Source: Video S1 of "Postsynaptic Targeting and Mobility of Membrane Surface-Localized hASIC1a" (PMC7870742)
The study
The authors build tools to label the acid-sensing ion channel hASIC1a at the cell surface, and use them to examine where the channel is and how it moves in cultured cortical neurons.

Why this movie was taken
It is a test of a live-imaging probe. Cultured cortical neurons from Asic1a knockout mice were transfected with hASIC1a carrying pHluorin in its extracellular loop (between residues 298 and 299), plus mCherry. pHluorin is a pH-sensitive GFP variant that is quenched in acidic surroundings. Only a green channel, taken to be pHluorin, is seen in the supplied frames; mCherry is not evident. Single panel, live imaging "with no delay" while extracellular solutions of different pH are perfused. The printed label at top left gives the solution pH (7.4 in the first and last frames). No clock is printed and the frame interval is not given. The scale bar has no printed length; the matching figure uses 20 µm, so this is probable only.

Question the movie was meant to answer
How, if at all, does the green signal of the tagged channel behave when the bath solution is exchanged?

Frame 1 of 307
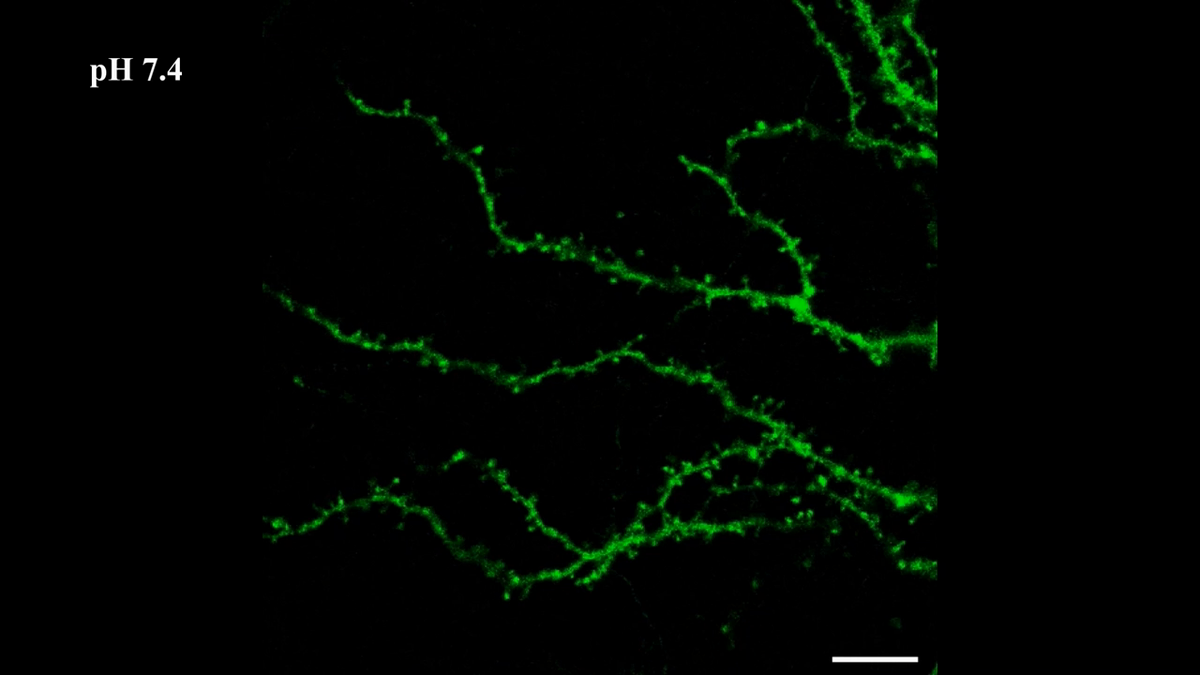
These are dendrites of cortical neurons that lack their own mouse ASIC1a and instead express human ASIC1a. ASIC1a is a trimeric channel that opens when protons bind its large extracellular domain, letting in mainly Na⁺; in neurons it is known to contribute to synaptic signalling and to acid-induced injury.

Here each tagged subunit carries pHluorin in that extracellular loop. The tag therefore faces the bath when the channel is at the surface, and the lumen when it is inside an organelle. Acidic endosomes and secretory vesicles should hide the tag, while the near-neutral ER can still let it shine. Changing bath pH will test which channels the solution can reach: surface tags should respond within the exchange time, whereas enclosed ones should be shielded at first.

At pH 7.4 the channels are expected to be mostly closed and surface pHluorin largely unquenched. Consistent with this, the signal runs along the dendritic shafts and into many small lateral protrusions, whose rounded heads and narrow necks identify many as probable spines. The channel thus reaches both shaft and spine compartments, where it could sense acid near synapses. This frame alone cannot separate surface channels from an ER pool; the coming solution change should.

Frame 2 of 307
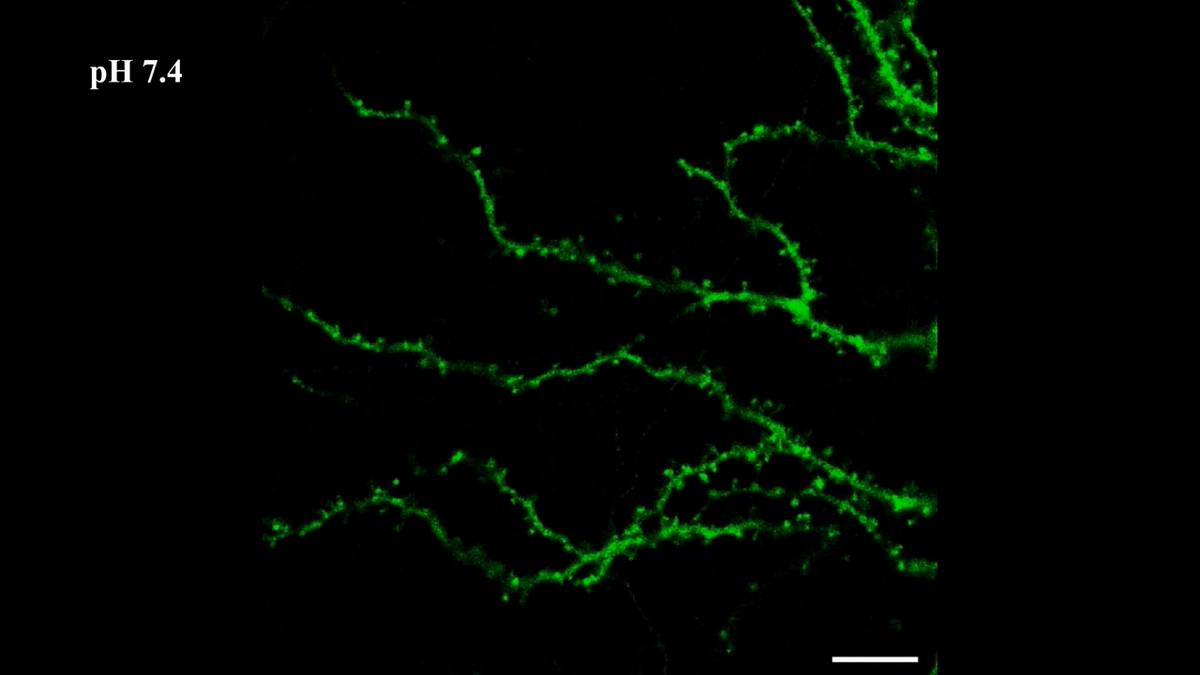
The channel population is at rest: with the bath still at pH 7.4, pHluorin stays bright along the same shafts and in the same spine-like heads, with no overall dimming or brightening. This steady signal is the baseline for judging the acid exchange. It does not mean the channels are fixed in place, because insertion, endocytosis and lateral diffusion could balance out without changing the total.

Very thin, beaded processes show slightly better between and below the dendrites. They were already faintly present, so a small focus shift explains this better than new growth or channel delivery, and it also accounts for the slightly altered look of some spines. Their thinness and lack of spines suggest axons. If so, some tagged channel enters axons too, at a much weaker signal than in dendrites, though a thin process also has little membrane to contribute. Surface and ER pools remain unresolved.

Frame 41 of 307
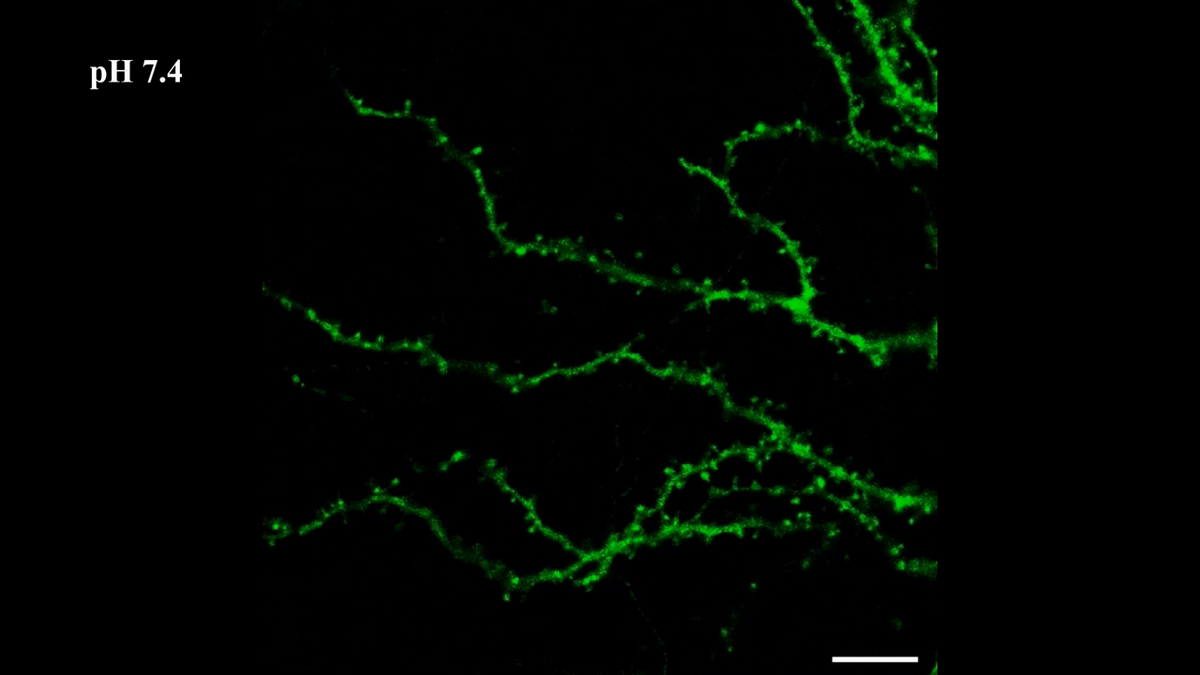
The channels are still in their resting state at pH 7.4, and their layout holds: the same dendritic shafts carry pHluorin, and the same spine-like heads can be followed throughout, with no clear gain or loss of a spine. Shaft and spine pools therefore look stable on this timescale, although individual channels could still be exchanging within them.

On top of this, spines and dim shaft margins lose about 6% of their signal, partly within the first few frames, while the bright shaft cores hold or even gain slightly. The thin, probably axonal processes stay faint. Photobleaching or net endocytosis into acidic endosomes would not strengthen the cores, so a slow focus drift toward the middle of the shafts is the likeliest cause, perhaps with mild bleaching beneath it. The resting baseline is thus nearly flat, and an acid response should stand out as a faster, larger drop that reverses when pH 7.4 returns.

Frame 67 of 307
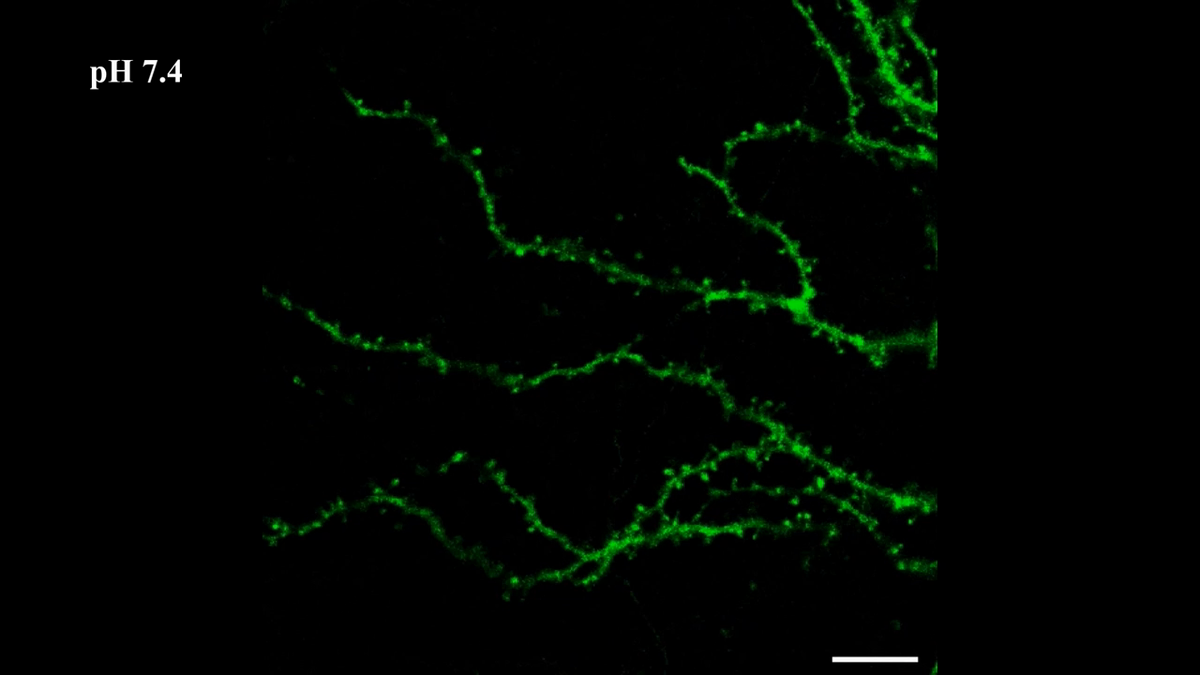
Acid probably begins to reach the surface channels at the very end of this interval, and protons start to quench their pHluorin although the label still reads pH 7.4. Until then the resting state holds: dendritic shafts and spine heads keep their signal, and the same spines can be followed throughout, including the cluster near the branch point of the middle dendrite.

In the last image of the interval, several faint, isolated puncta beneath the lowest dendrites lose between about half and all of their signal at once. The dendrites in the lower part of the field dim by roughly a tenth together, while the uppermost ones stay level. A focus shift would more likely change dendrites in either direction, and endocytosis would hardly take several separate puncta and the nearby dendrites in one step. Acid arriving late in a top-to-bottom scan, or from the lower side, explains the pattern better. The puncta would then be mostly surface channel, open to the bath. Surface and ER pools on the dendrites remain unresolved until quenching is complete.

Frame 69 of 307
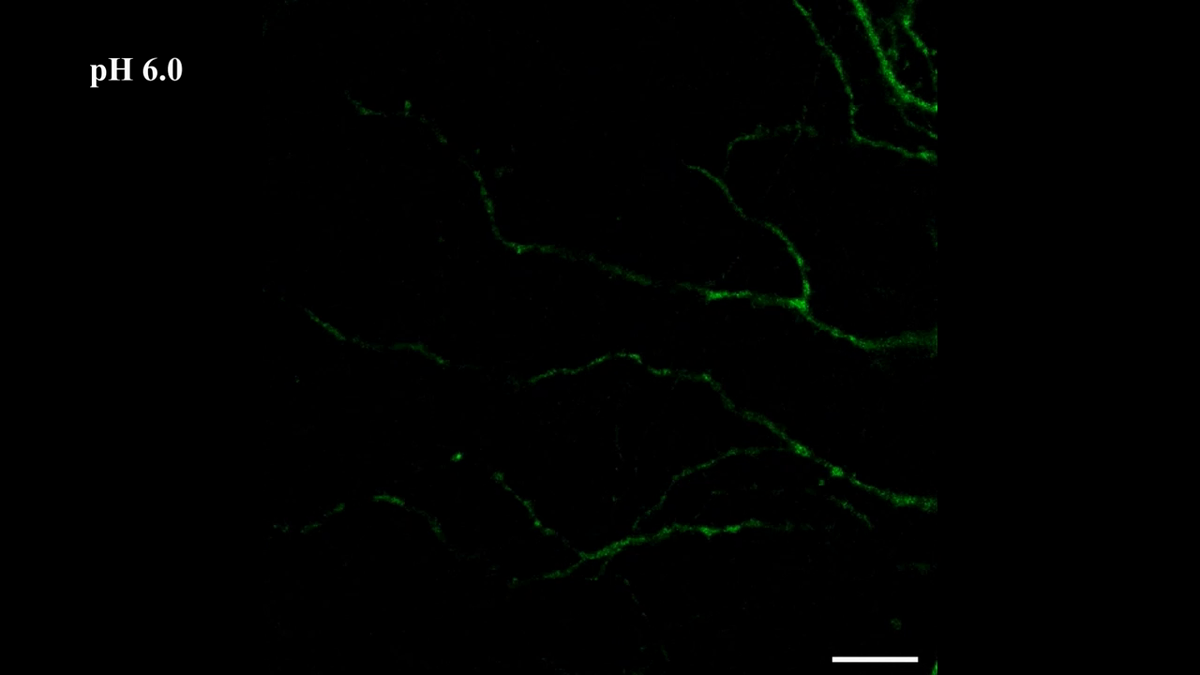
The acid now reaches the surface channels, and protons quench their exposed pHluorin. Between one frame and the next, the signal collapses across all dendrites, far faster than the earlier baseline loss. Bleaching or endocytosis would hardly act so abruptly everywhere, although a cut in the recording at the label change cannot be excluded.

Spine heads almost all disappear, including the cluster near the middle dendrite's branch point, while shafts keep a thinner, smoother core. Spines probably persist but go dark, because their channels sit mainly in the plasma membrane. The surviving core is protected from the bath and probably marks channels in dendritic ER, which is near neutral and sparse in most spines; incomplete quenching may add a little. The faint, probably axonal processes dim much less, hinting at a shielded pool there, or non-pHluorin background.

pH 6.0 should also open, then desensitize, ASIC1a, but this signal reports proton exposure, not current. Recovery at pH 7.4 remains the decisive test.

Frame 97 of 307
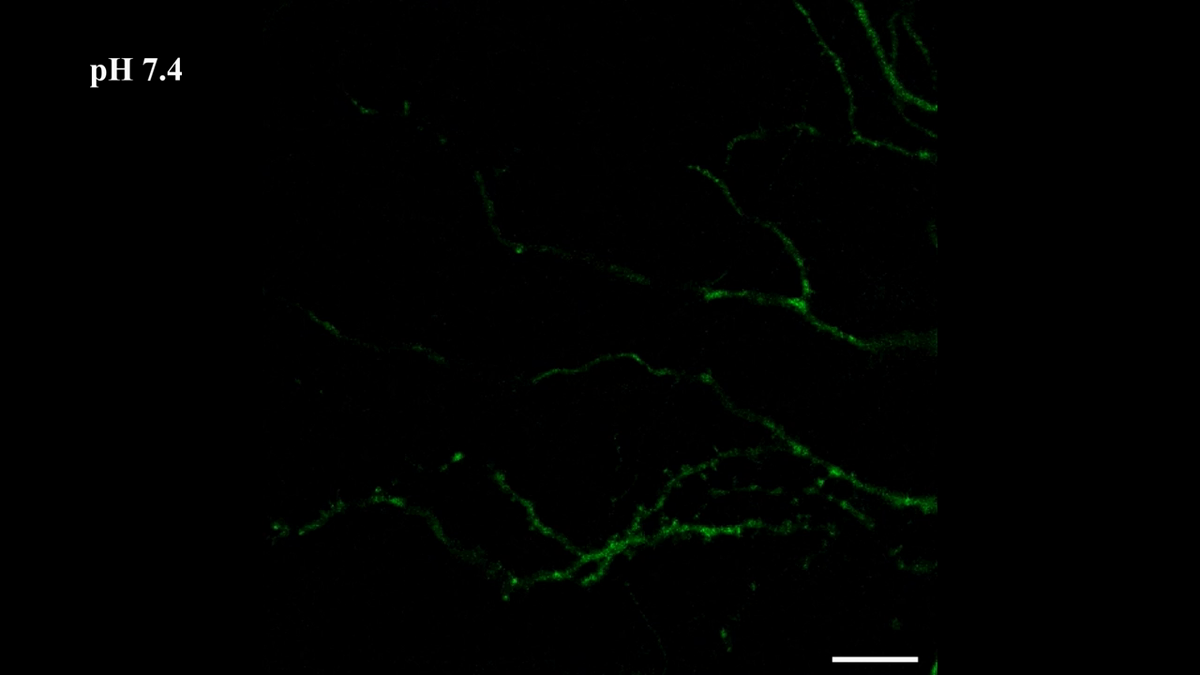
The neutral bath returns and surface pHluorin loses its quenching protons, so the tag shines again. The lowest dendrites regain spine heads and a rough, bright outline in a single step, to about a third to a half of their full recovery, while dendrites above them still show only the smooth, acid-resistant core. The boundary even cuts across the middle dendrite's lower branch, so it probably reflects a top-to-bottom scan catching the exchange midway rather than different channel pools, although an advancing solution front is possible.

During pH 6.0 the core faded by only about 8% and spines stayed dark. That fits a shielded, probably ER, pool, with bleaching or mild internal acidification beneath the fade. Such fast recovery favours deprotonation of tags already at the surface over new channel delivery, and shows the spines were hidden, not lost.

Isolated puncta below the dendrites return too, so their channels face the bath. One dim punctum set apart from the dendrites kept its signal through the acid, so it holds shielded channel or non-pHluorin background.

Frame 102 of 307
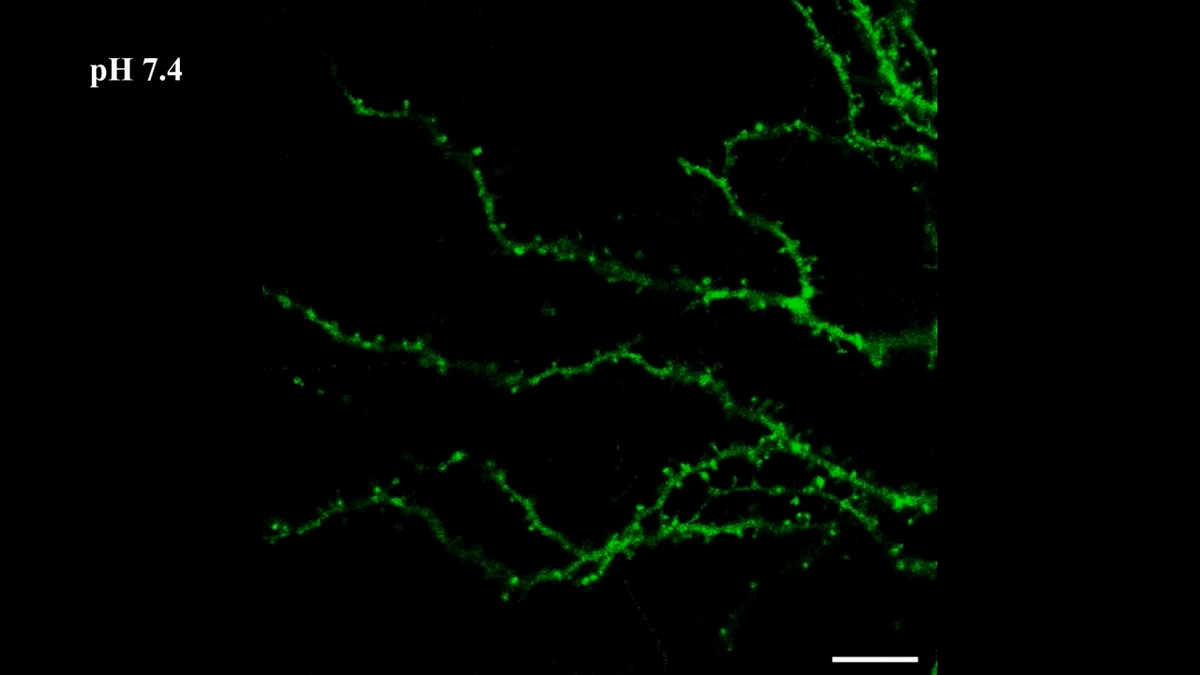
Washout of acid now deprotonates surface pHluorin throughout the dendrites. The upper dendrites, which last carried only the smooth core, first regain a dim outline with spine heads, then brighten strongly everywhere within a few frames before the rise levels off. The intermediate stage suggests that solution mixing sets the pace, since pHluorin itself is known to respond much faster, and shows that the lower dendrites' earlier recovery was only partial.

Spines reappear in every branch, including the cluster at the middle dendrite's branch point, and gain most relative to the shafts. Their channels are therefore mostly at the surface and open to the bath. Fast, field-wide recovery in existing structures rules out bleaching as the main cause of the acid loss and makes mass channel insertion unlikely.

The faint thin processes hardly brighten, so they probably carry little surface channel; shielded channels or non-pHluorin background fits better, which weakens my suggestion of tagged channels in axons.

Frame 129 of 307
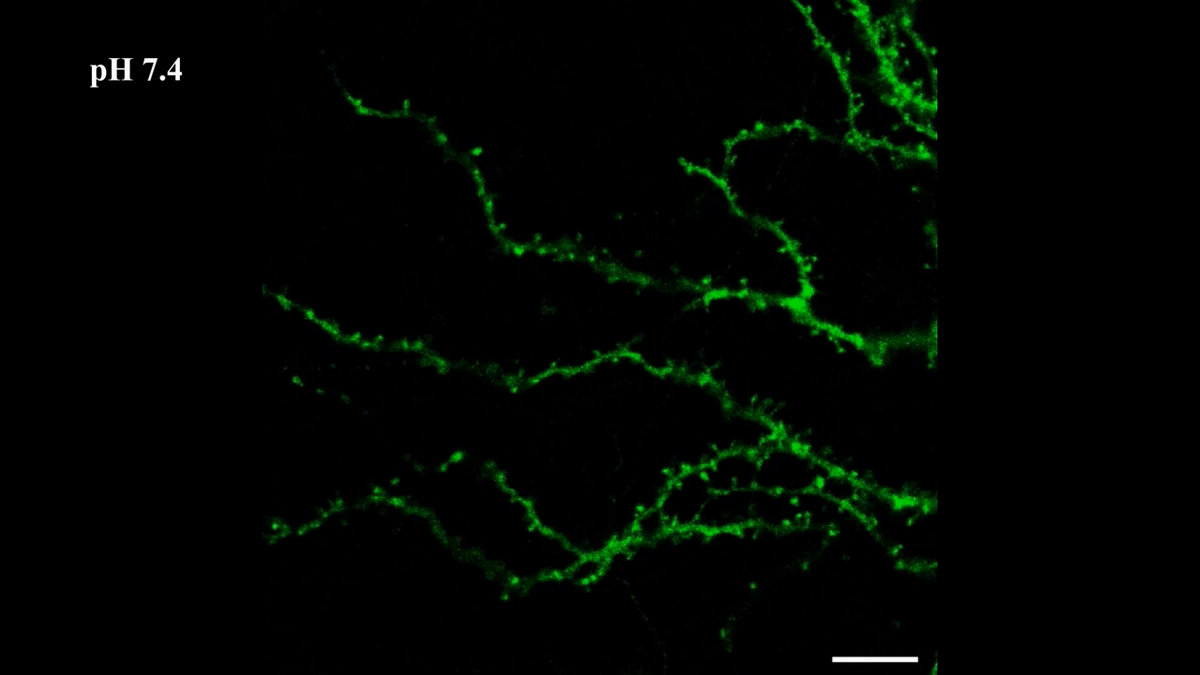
The surface channels have settled back into their resting pH 7.4 state, with the tag again free of quenching protons. pHluorin holds a plateau with only a slight, widespread fade, most visible in dim shaft stretches, which fits renewed bleaching or slight focus drift. The absence of a further rise suggests that solution exchange is essentially complete and that no slow channel delivery adds to the recovery.

The same spines persist in every branch, including the cluster at the middle dendrite's branch point, so one acid exposure has caused no obvious spine loss or large net removal of channels from the surface. Smaller internalization could hide within the fade. The isolated puncta below the dendrites also stay visible, which supports acid quenching as the cause of their earlier loss.

From other work, human ASIC1a recovers only slowly from desensitization at pH 7.4 (PMC8009679), and mammalian ASIC1a loses current over repeated acid pulses (PMC7041949). The channels are probably closed, but how many could open again is unknown, because pHluorin cannot report this.

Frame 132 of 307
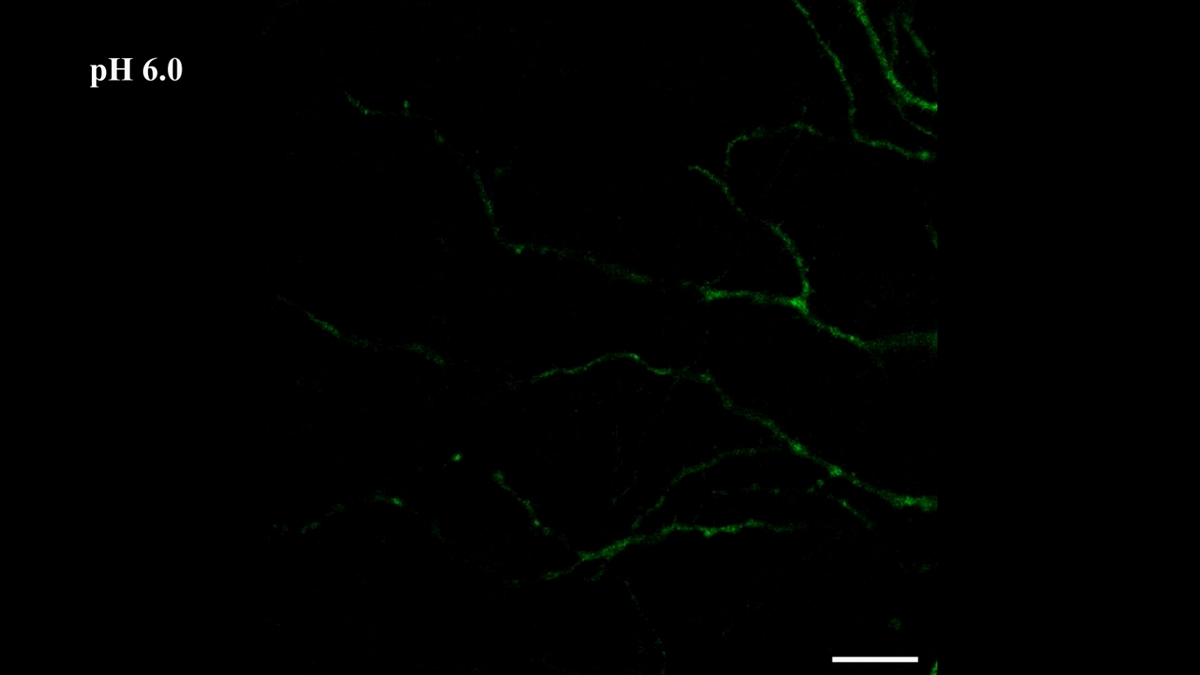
The second acid pulse protonates and quenches surface pHluorin again, so the response is repeatable. The lower dendrites lose their spines and rough outline first, while the upper ones, near the top of the field, keep about nine tenths of their acid-sensitive signal. By the next scan the upper dendrites are also stripped to a smooth shaft core. Lower dendrites also led during washout, which fits either a top-to-bottom scan catching each exchange midway or solution arriving from their side; this exchange alone cannot separate these.

The cluster at the middle dendrite's branch point vanishes with the other spines, as do most isolated puncta, confirming that these channels face the bath. A surviving shaft core again points to a shielded, probably ER, pool. One bright punctum near the lowest dendrites also resists acid, as it did in the first pulse, and keeps about half of its signal, so it may hold enclosed channels in a near-neutral compartment.

The thin processes barely change, again suggesting little surface channel there.

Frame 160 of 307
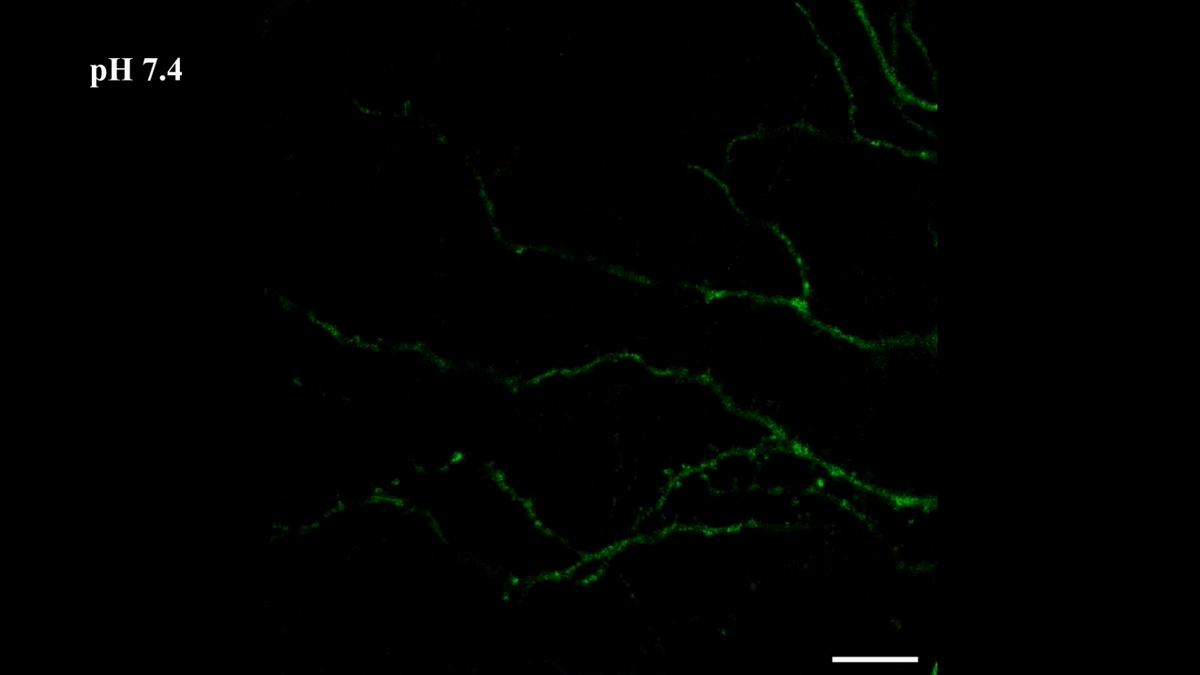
Neutral solution is again stripping the quenching protons from surface pHluorin, starting with the lower dendrites. Spine heads and rough membrane outlines return along their curved side branches and left-hand ends, while the uppermost dendrites still show only the acid-resistant core. Lower regions have now led every exchange caught midway, which a top-to-bottom scan or a solution front could both explain.

Throughout the acid pulse, spines stayed dark and the shaft core held with at most a slight fade. The shielded, probably ER, channels therefore kept a pH high enough for pHluorin to shine. Reappearance of spines after a second exposure argues against their loss or a large removal of surface channel, though partial recovery cannot yet exclude a modest loss.

The acid-resistant punctum near the lowest dendrites now broadens and gains bright neighbours. I described it as enclosed channels; it more likely combines a shielded pool with nearby surface channels, perhaps in an out-of-focus dendrite segment.

